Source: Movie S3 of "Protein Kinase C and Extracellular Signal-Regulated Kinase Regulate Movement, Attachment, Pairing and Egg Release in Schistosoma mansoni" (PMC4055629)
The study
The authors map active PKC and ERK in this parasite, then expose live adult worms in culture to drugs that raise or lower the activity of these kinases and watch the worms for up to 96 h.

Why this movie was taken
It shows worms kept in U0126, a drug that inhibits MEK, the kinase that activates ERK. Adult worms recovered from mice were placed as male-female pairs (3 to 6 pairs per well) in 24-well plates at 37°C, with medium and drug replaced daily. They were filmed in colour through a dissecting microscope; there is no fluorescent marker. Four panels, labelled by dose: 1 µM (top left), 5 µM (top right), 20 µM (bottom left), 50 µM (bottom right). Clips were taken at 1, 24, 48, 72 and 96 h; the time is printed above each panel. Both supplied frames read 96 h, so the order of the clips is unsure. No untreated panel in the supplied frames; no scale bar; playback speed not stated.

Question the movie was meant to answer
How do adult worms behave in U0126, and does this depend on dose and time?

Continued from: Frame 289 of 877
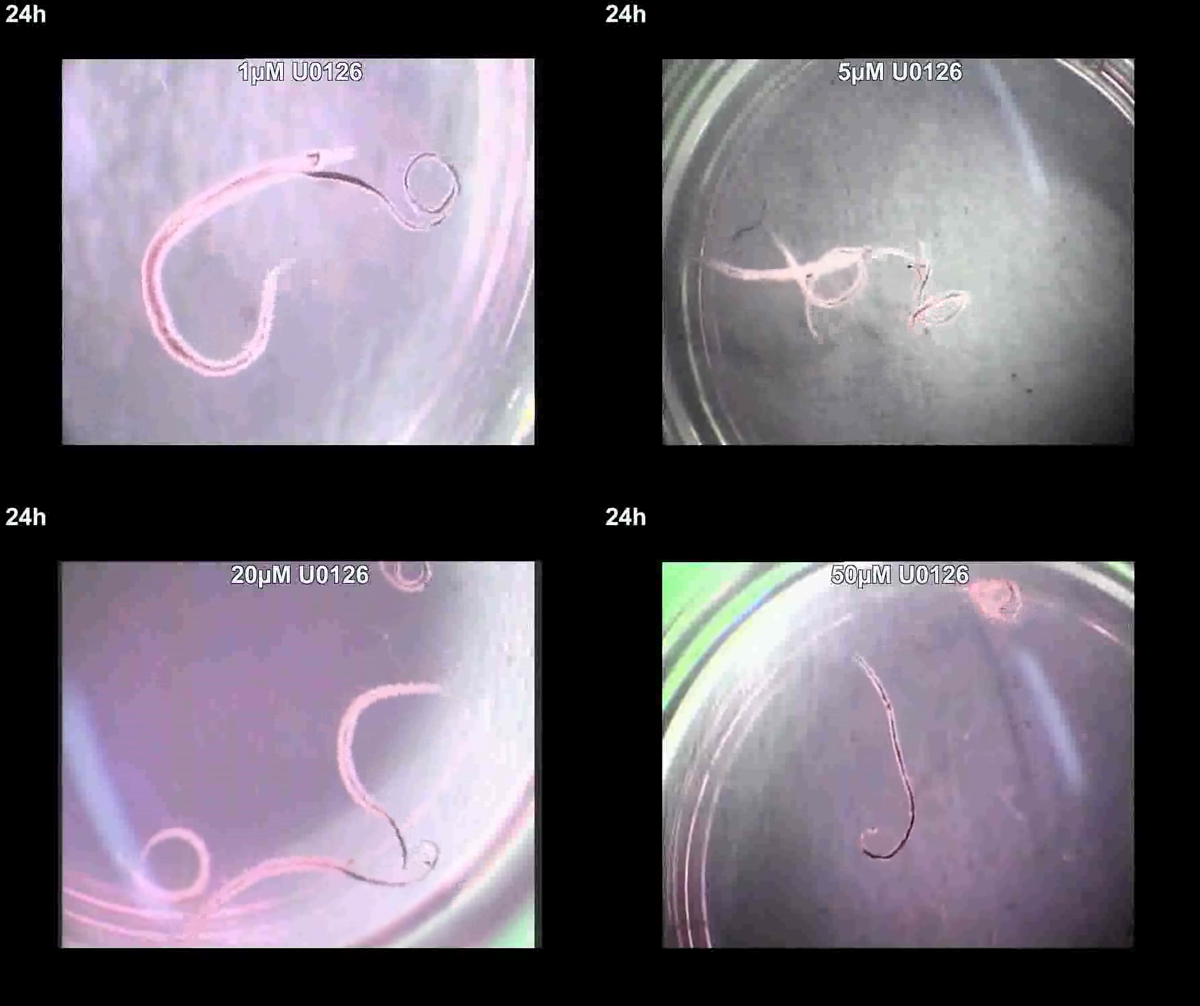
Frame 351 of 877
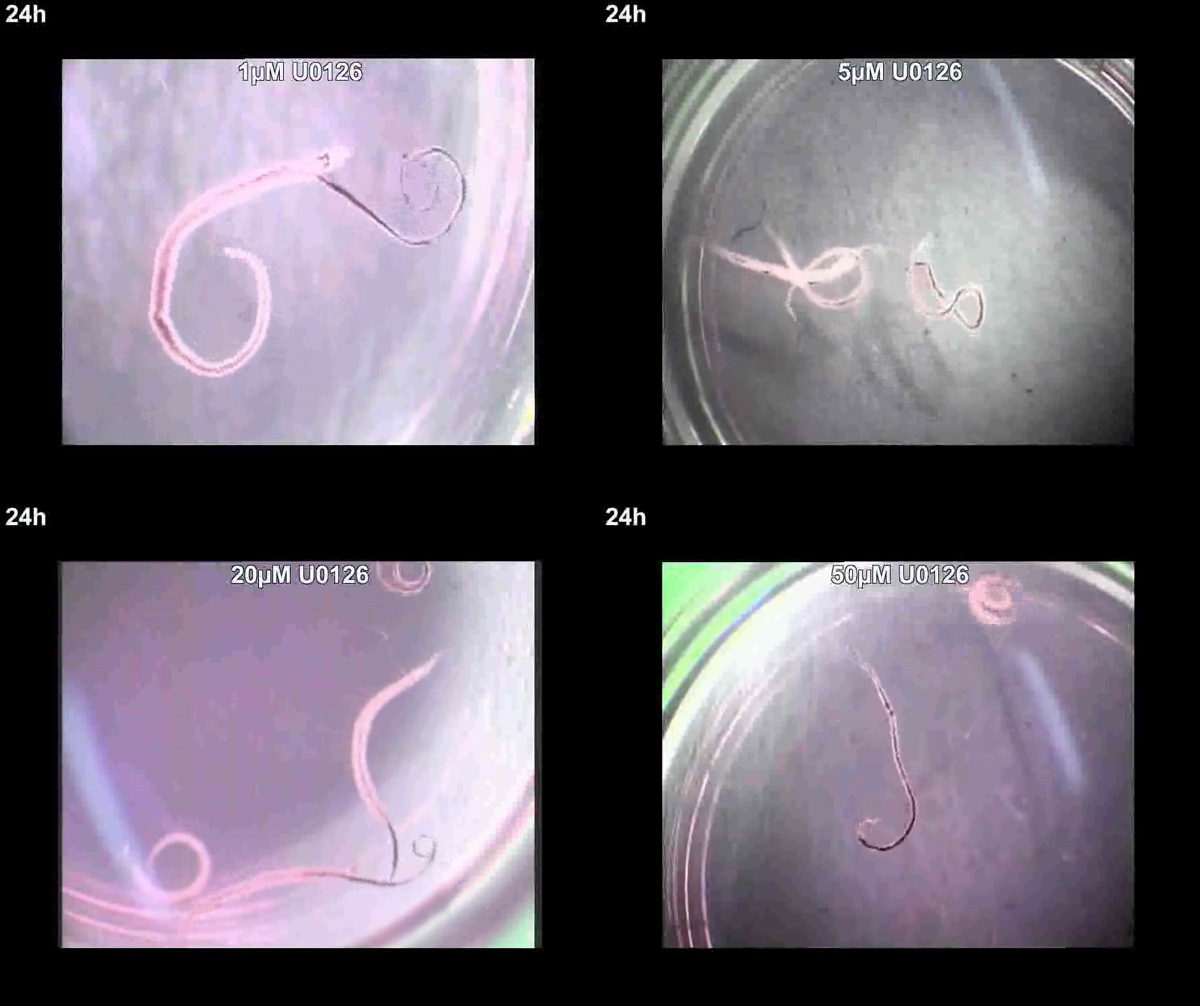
At 24 h in 50 µM, the compact male's body-wall muscle still goes through a full cycle of relaxation and contraction. He quickly throws one end out of his coil, then draws it back in more slowly until he is wound tight again. The coil is therefore an actively regained posture, not rigid contracture, probably produced by stronger contraction along one side. His slender neighbour barely moves beyond her hooked end, and the gap between them persists, so he is active without holding her.

At 1 µM, the male curls his rear inward while his front shortens and broadens, probably as longitudinal muscle reverses the earlier extension. His mate straightens the part nearest him and opens her ring, still joined. At 5 µM, the probable couple beside the tangle reshapes its loop and briefly lifts its pale front, and a pale strand from the tangle loses contact with it. At 20 µM, the upper male partly straightens; both slender dark parts stay in contact.

Dose therefore does not simply track loss of movement here, though a single coiling male cannot establish a drug effect.

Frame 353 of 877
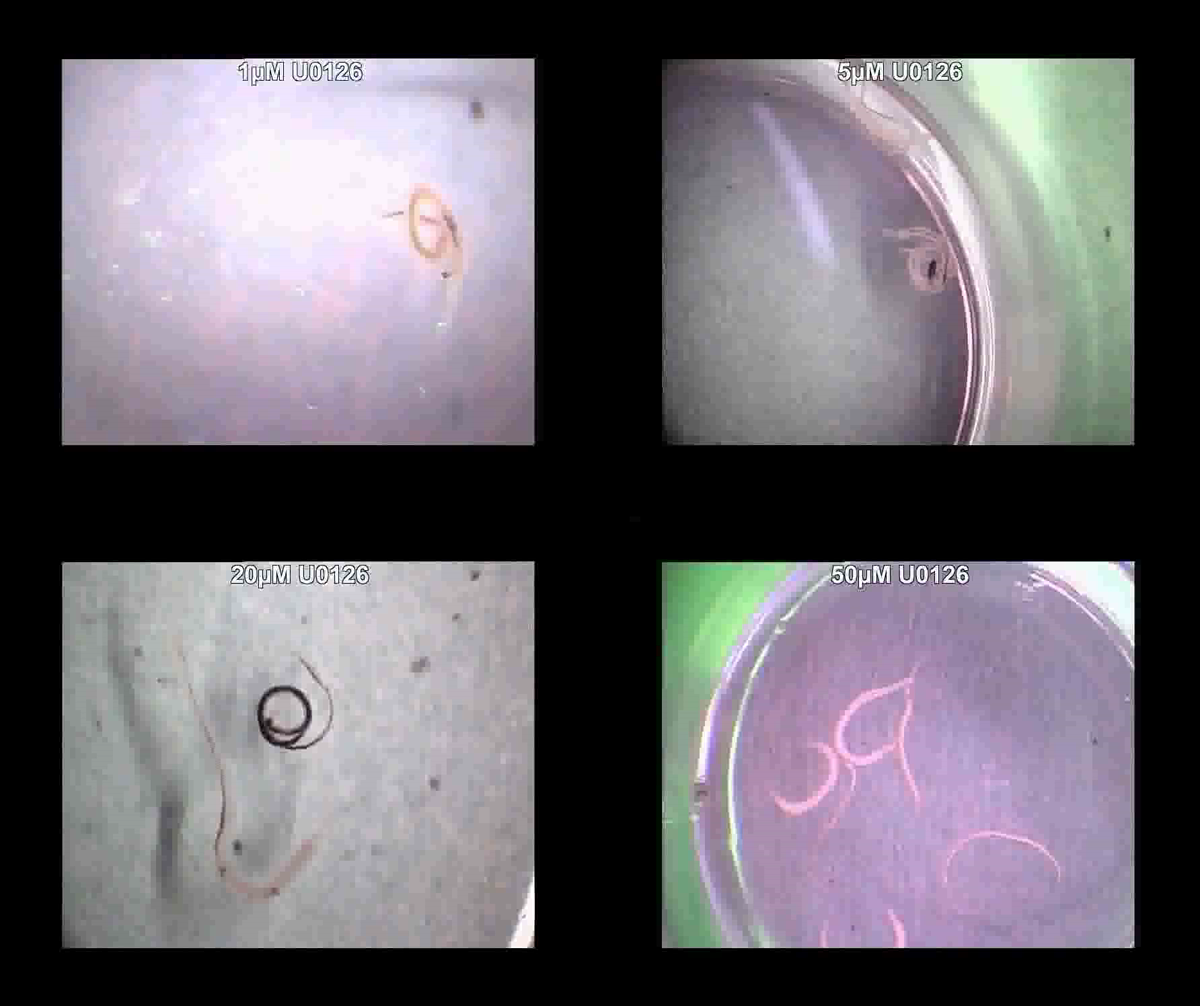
The worms are now seen in a new clip, so none of this change is movement. The clock is blank; 48 h is likely but unconfirmed, and differing magnification rules out comparing body sizes with 24 h.

At 20 µM, one worm is wound into a tight, very dark ring with a thin, paler free end. She is probably a female outside any male's canal, her pigment-filled gut darkening the coil and her slender front trailing. Nearby, a slender body runs into a thicker, pale, curved one, probably a female still partly held by her mate. Paired and unpaired females may therefore coexist in this well.

At 50 µM, several pale worms lie arched or looped, some touching, while one thin worm, probably a female, curves alone. Separation thus recurs at this dose, though touching bodies may include couples. At 1 µM, a ringed worm has dark material along it, perhaps a held female; at 5 µM, a tight tangle hides pairing. Coiling at every dose means posture alone cannot show ERK dependence.

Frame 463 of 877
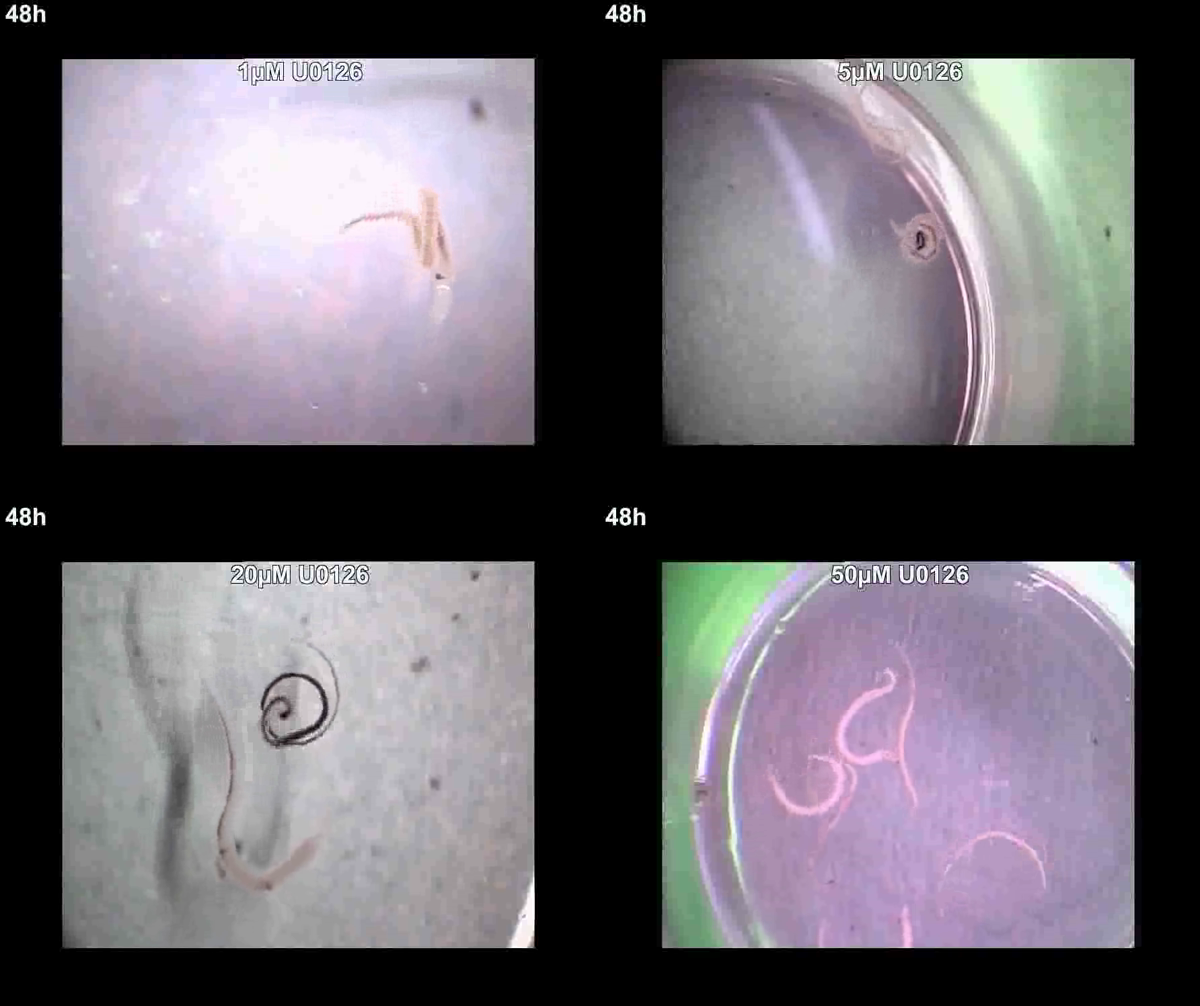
Worms in every well still work their body-wall muscle at 48 h, a time the clock now confirms, so two days at 50 µM has not abolished movement. At 20 µM, the probable female repeatedly tightens and loosens her spiral. Beside her, the slender body leading from the thick pale worm shortens and re-extends more than once while the thick part hardly moves. Alternating longitudinal and circular muscle contraction would do this, as a protruding female probes from a mate who stays put.

At 1 µM, the ring folds narrow as a slender end reaches out and the pale part at its other side shortens. At 5 µM, the tangle draws its loose ends in.

At 50 µM, one arched worm hooks its end away from its slender neighbour, though they still touch lower down; another nearly closes its curve, then reopens. The solitary slender worm curls and re-extends but stays alone. Persistent separation alongside motility again points away from simple paralysis, without showing that ERK loss is the cause.

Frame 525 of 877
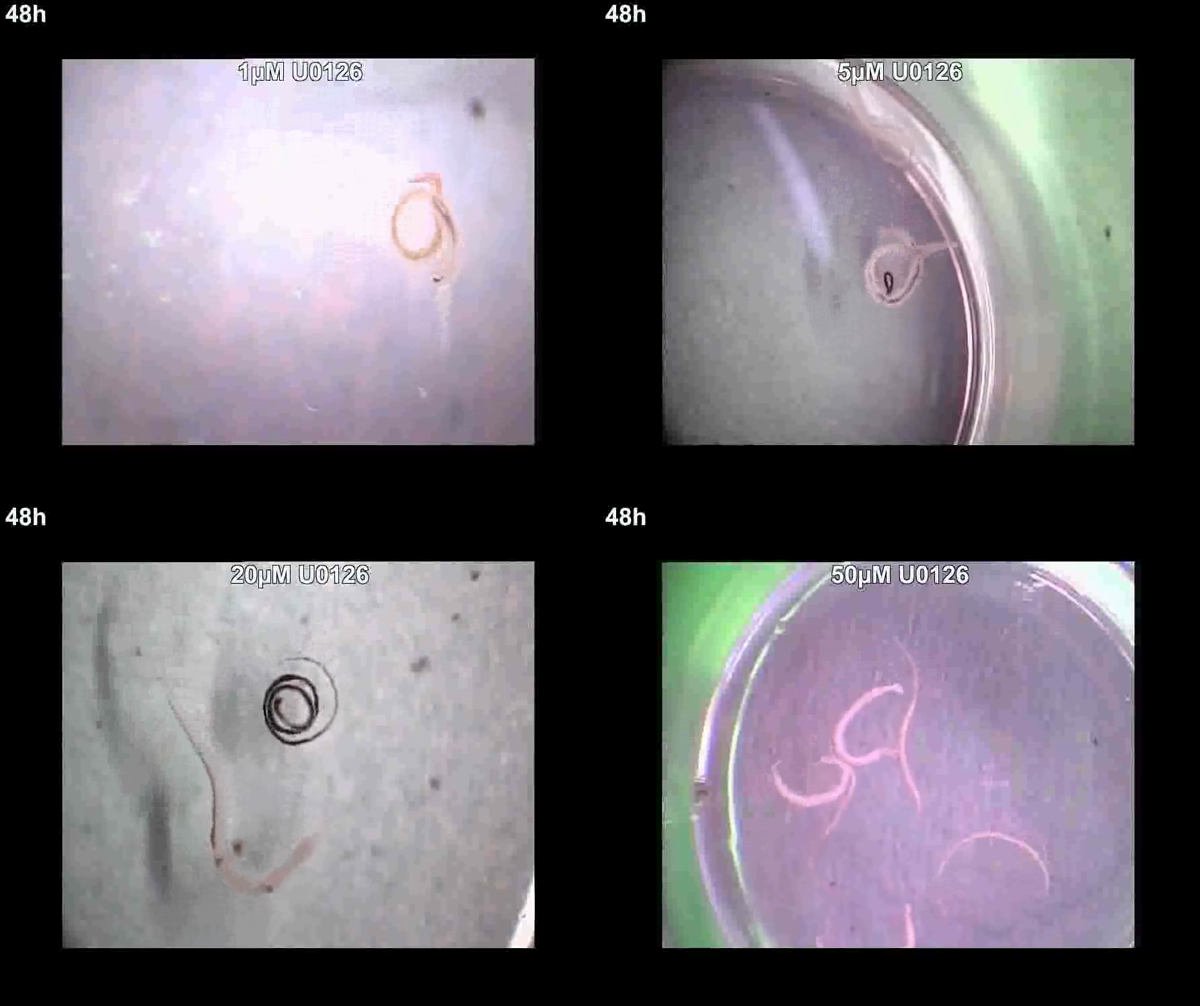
At 48 h, worms at 1 and 5 µM make the broadest posture changes, while the visible worms at 50 µM mainly bend their ends, so movement persists at every dose. At 1 µM, the folded ring stays narrow while the pale part below it bends sideways; late in the interval the ring opens into a wide loop as the slender end draws in, and the pale part thins and lengthens. At 5 µM, the pale coil loosens away from the well wall and ends with a narrow arm reaching back to it, perhaps a sucker-bearing front gripping plastic. A dark loop stays inside as the coil moves, so this "tangle" is probably a couple, with the male still carrying the female.

At 20 µM, the lone probable female winds her inner end into concentric turns, partly loosens, then tightens again. Beside her, the slender part sweeps over and retracts while its thick mate briefly flattens his curve and bends again, and the two stay joined; both partners therefore move, not only the protruding female.

At 50 µM, one arched worm relaxes its hooked end and another opens its curve, while the solitary worm hardly moves. This could mean reduced vigour, but differing magnification and pauses between bouts prevent ranking doses.

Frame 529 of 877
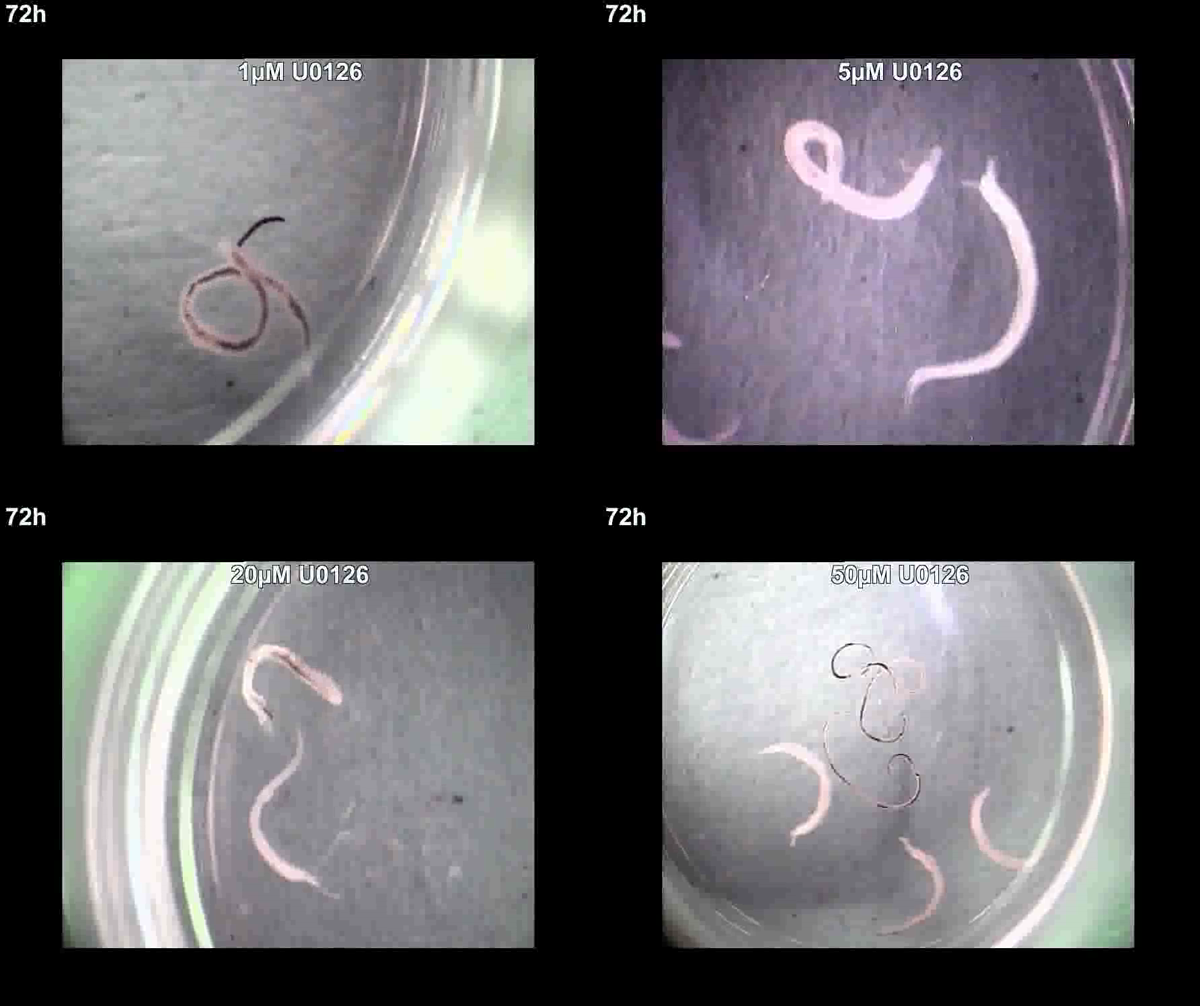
By 72 h at 50 µM, the sexes have largely come apart. Three stout, pale, arched worms, probably males, lie singly with no dark female visible along them. Several slender, dark-marked worms, probably females, loop together elsewhere with a fainter pale body. This is the clearest evidence yet that males at this dose no longer hold their mates. The switch from 48 h is a cut, so separation itself was not seen, and motility at 72 h cannot be judged yet.

At 1 µM, one couple remains joined: a dark line follows the looped male's body, and a dark length of female projects from his canal. Two thick males at 5 µM show no dark female; the ends carry small projections, probably the oral and ventral suckers. At 20 µM, one curved male carries a dark stripe, perhaps a held female or his own gut. The other shows no dark female, but a thin pale strand lies beside one of its ends and could be the free front of a held mate.

Pairing loss is therefore clear only at the top dose. Weakened muscular grip or disturbed neural control could cause it, but so could general drug or culture stress.

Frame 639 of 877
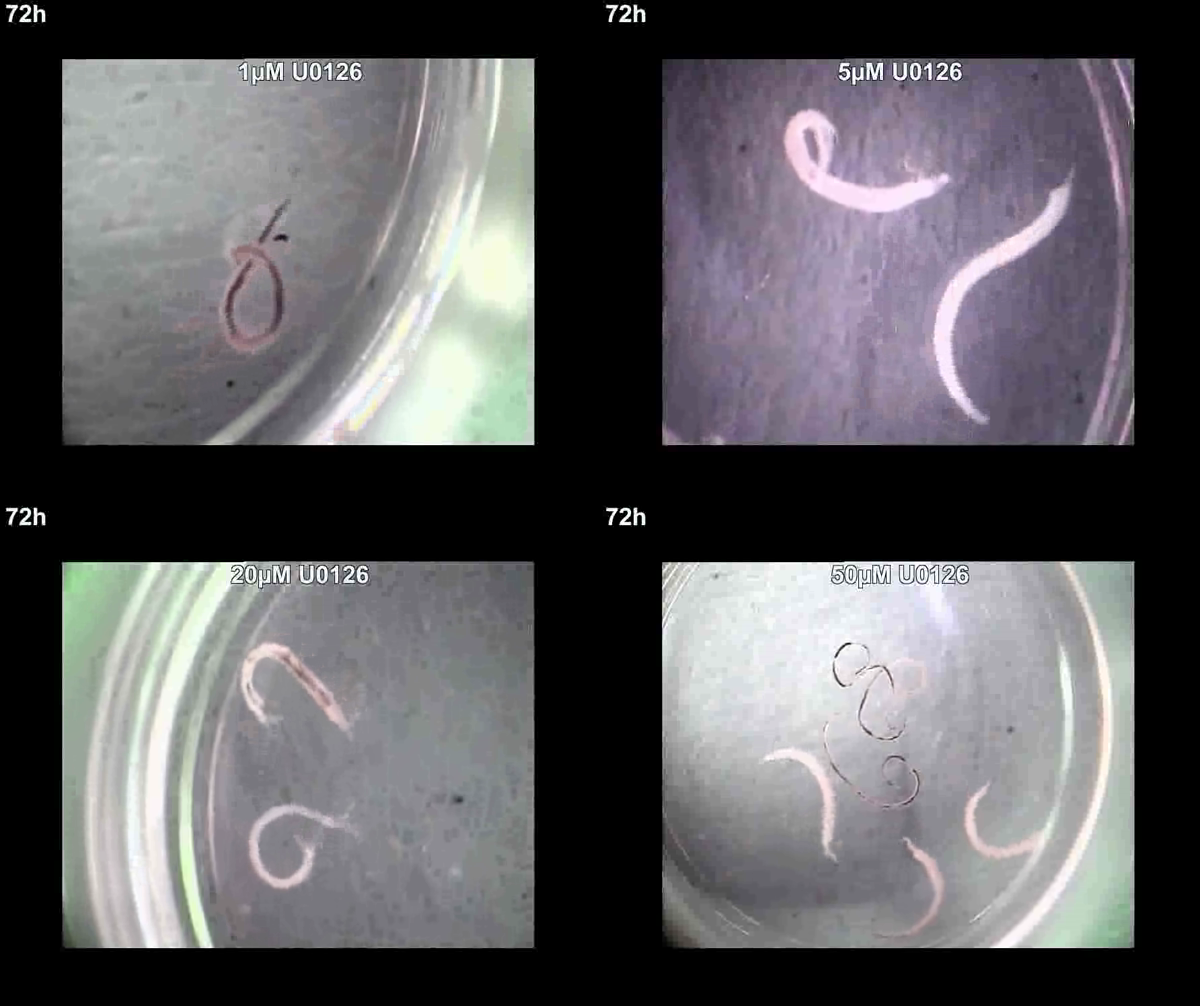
At 72 h the males at 50 µM can still work their body-wall muscle, while the slender, probably female worms move far less. One male straightens from an arch until he is almost a rod, then bends again at his upper end only; another tightens his curve beside the well wall. The females' dark loops stay in place, though their free ends slowly shift and one tip winds further into its spiral, so their muscle is not dead. No male takes hold of them, so the sexes stay apart although neither is paralysed. The females' slow movement contrasts with the vigorous bending seen at 1 h and may mean weaker neuromuscular drive, but these may be different individuals, or resting.

At 1 µM the couple lengthens and then quickly folds its loop narrow before reopening it as a ring; the dark line stays along the male, so his grip survives a whole-body contraction. At 5 µM one male holds his curve for most of the interval, then quickly reverses it, swinging his front toward the well wall. At 20 µM the worm with no dark female curls into a closed ring and slightly reopens it. The thin pale strand moves with its end, which suggests a held female with her pale front free. Reduced movement thus appears mainly in the females at the top dose.

